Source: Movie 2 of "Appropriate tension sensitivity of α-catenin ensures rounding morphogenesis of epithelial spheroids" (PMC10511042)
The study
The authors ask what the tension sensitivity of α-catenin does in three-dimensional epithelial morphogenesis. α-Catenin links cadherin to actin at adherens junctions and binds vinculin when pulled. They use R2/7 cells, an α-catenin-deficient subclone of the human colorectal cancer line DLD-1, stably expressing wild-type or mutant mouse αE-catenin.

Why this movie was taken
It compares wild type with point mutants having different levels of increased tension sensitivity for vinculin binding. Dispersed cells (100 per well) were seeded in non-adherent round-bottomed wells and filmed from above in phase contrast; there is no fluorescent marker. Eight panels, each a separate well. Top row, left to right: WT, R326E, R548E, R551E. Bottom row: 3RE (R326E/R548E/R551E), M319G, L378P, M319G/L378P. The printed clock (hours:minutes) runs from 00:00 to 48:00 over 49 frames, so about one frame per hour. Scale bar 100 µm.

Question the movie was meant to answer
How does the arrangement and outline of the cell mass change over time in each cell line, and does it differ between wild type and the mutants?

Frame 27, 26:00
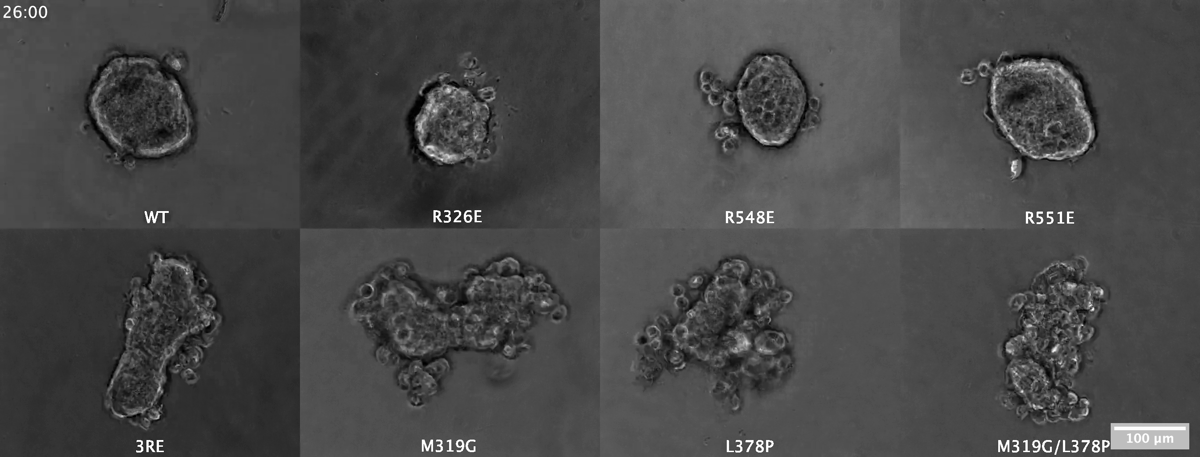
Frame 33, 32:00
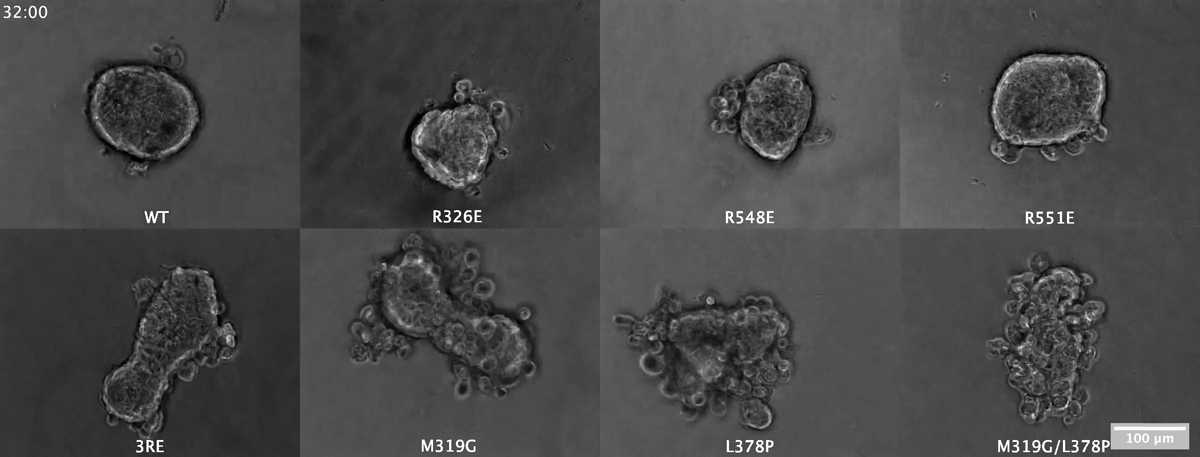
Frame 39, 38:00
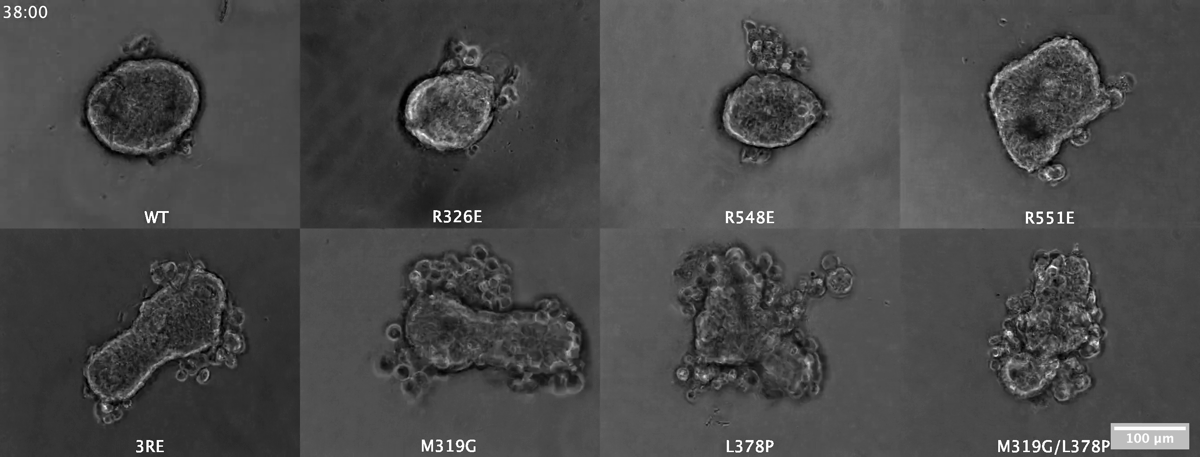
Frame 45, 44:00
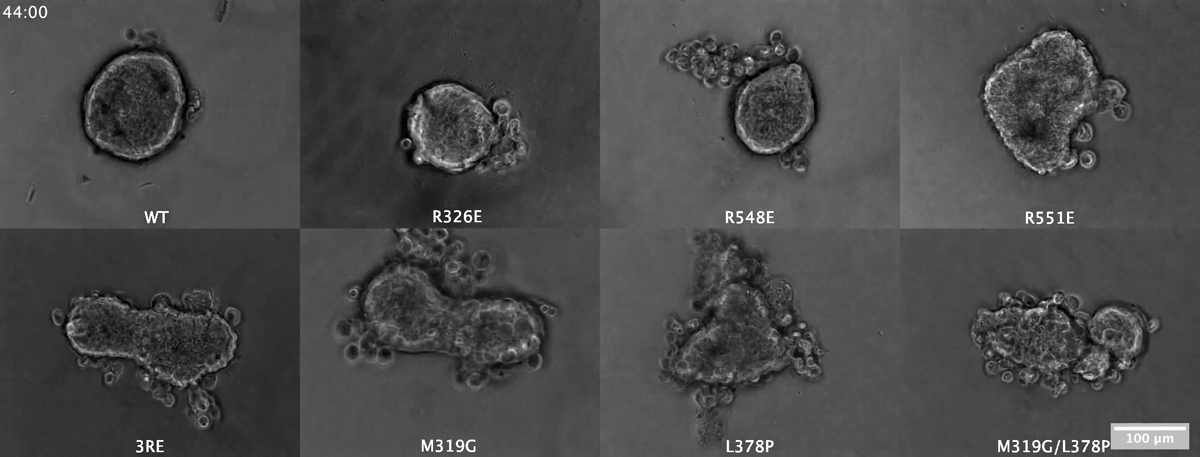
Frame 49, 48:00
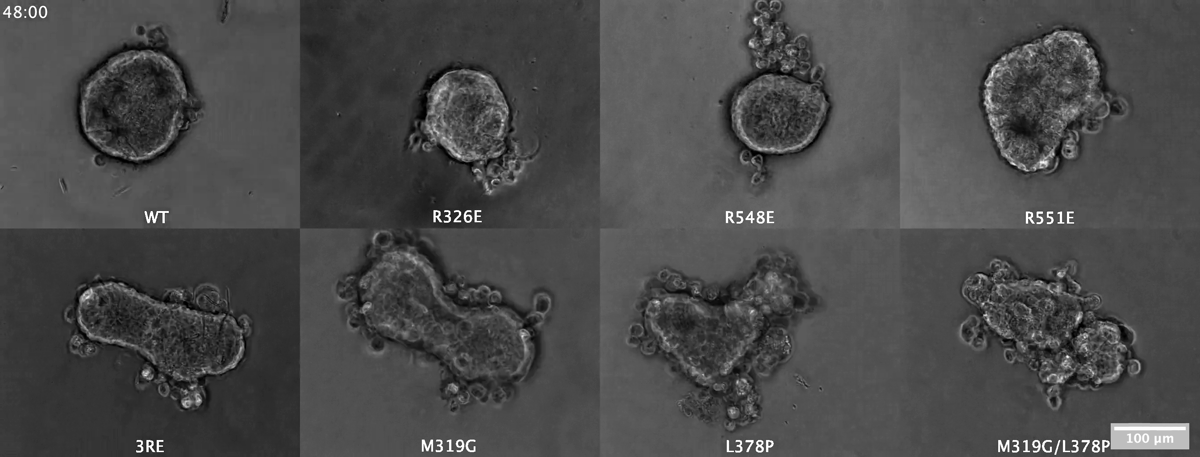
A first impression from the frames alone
R551E's flat, later concave side is the side lined by unincorporated round cells. Frames: at 30:00-32:00 round cells line one flattened side, while the opposite side is a smooth dome. As the body turns between 32:00 and 38:00, the round cells appear to move with that side, and the notch opens between and beside them. They still sit there at 48:00. The notes describe the notch and the round cells separately, not their shared position or the flattened precursor at 30:00. Inference: weakly adhesive or shed cells may lower surface tension locally, or local shedding may remove cells from that side. Alternatively, a dent formed for another reason may simply shelter stray cells.

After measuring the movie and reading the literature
Late dent forms beside long-attached stray cells
In one well of mutant (R551E) cells, a shallow dent opened at about 37 hours on the side of the clump that had carried loose round cells for many hours, but an earlier dent formed where there were none, so whether the cells have anything to do with the dent cannot be told from this single clump.

First, what could not be tested: there is one R551E well, no replicate in the four other movies opened, no removal of the loose cells and no third dimension. Cause is therefore open.

R551E α-catenin binds vinculin more readily than wild type, and the paper says such mutants form distorted spheroids. The first reader noticed that this body's late notch faces the side carrying loose round cells.

The coincidence is real. I traced the rim without the attached cells and followed it in a frame that turns with the tissue. The cells keep to roughly half of the outline: 97% of their signal at 29-32 h, 86% at 37-48 h. The notch opens in that half between 36 and 37 h (1.2 to 5.2 px) and reaches 8.9 px, about one cell diameter or less. In all 12 frames from 37 h the deepest dent is on cell-bearing outline.

As a rule it is weak. Of three dents lasting two or more frames, two were on the cell side and one was not: the 22-25 h dent had no measurable cells. The 'flattened precursor' is not special, since a cell-free arc was at least as flat at 30-32 h and several cells sat on sharp corners. Cells occupied the future notch arc for about 20 hours with little denting. Late, within the cell side, occupancy is 0.27 on concave and 0.23 on convex outline.

Some measurements favour a link. Occupied outline was flatter than free outline in 23 of 29 R548E frames, 19 of 29 R326E frames and 14 of 24 WT frames, and an R548E dent at 32 h was occupied. The trace touches the clusters there, so this may be a measuring bias. It removes those wells as clean counter-examples.

The plainest account, inferred rather than shown, is imperfect rounding of a body made from two lobes with stray cells already parked on one side. L378P spheroids fuse poorly in the paper; R551E was not tested. The cell-free dent fits one end of the old seam, but the late notch misses the other end by 25-45°. Sheltering of cells, a local effect of the cells, tilt and uneven growth all remain.

Fig. 1D already shows the final notch and cells, without comment. Mature spheroids excluding single cells is known elsewhere (PMC8358442). What is left as new is one uncommented co-location and its timing. Interest is low.

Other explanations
1) Stray cells collect or are retained in a hollow (shelter), about 20%. For: notch-arc occupancy 0.09-0.15 at 33-38 h becomes 0.25-0.32 from 39 h, after opening; 1-402 clefts hold cells. Against: arc occupancy was as high at 30-32 h (0.21-0.29), before the notch, so the rise is not unique.
2) Cells lower local surface tension, or local shedding dents the wall, about 12%. For: cells there first; all 12 late frames; occupied outline tends to be flatter in R548E and R326E. Against: cell-free dent at 22-25 h, a lag of about 20 h, occupied convex corners. Blebbistatin hardly changed rounding of WT, 3RE or L378P; R551E was not tested.
3) 3D rolling brings a dent into profile, about 10%. In-plane registration steps are small (-7 to +6°) at frames 36-40, but tilt is invisible here.
4) Uneven growth or buckling, about 8%. Traced area rises from 8,440 px (33 h) to 10,197 (38 h) and 11,013 (48 h); flattening would look the same.
5) Tracing artefact: not for the notch, which is plain by eye; quite possible for dents of about 2 px and for the control-well statistics. A check's coarser trace drew across the notch at 48 h and made 9 rather than 12 of 12 late dents cell-bearing.

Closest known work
Nearest: PMC10511042 (source, opened): hypersensitive mutants give distorted spheroids, L378P fuses poorly, and Fig. 1D shows this very body. Left as new: only that, in one body, the late notch lies on the side carrying loose cells, plus its timing (37 h).
PMC8358442 (opened, passages): mature smooth ovarian cancer spheroids neither coalesce nor take in single cells, unlike early clusters. Same: loose cells stay outside a smooth body. Differs: other cells, basement-membrane mechanism, no link to a dent.
PMC7387529 (opened, passages): spheroid fusion departs from the liquid-drop model. Relevant to coalescence; no stray cells or late dent.
PMC9468677 (opening only): surface tension of model tissues.
The five searches gave no paper linking unincorporated surface cells to a local dent.

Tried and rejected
Texture-threshold segmentation absorbed the round cells; replaced by a rim-following trace. Two-ends-of-one-seam idea: the left end fits, the right end misses the late notch by about 25-45°, so not claimed. My earlier claim that R548E shows a cluster on an undented body was dropped as a control: it holds by eye and in median late depth (0.4 px), but occupied outline was flatter in 11 of 12 late frames. My earlier wording that WT occupied outline is usually as convex as the free outline was also dropped: it was flatter in 14 of 24 frames. The 3RE trace failed, cutting off a lobe, and is not used; M319G, L378P and M319G/L378P were judged by eye only. Flattened precursor tested arc by arc: not unique to the cell side.

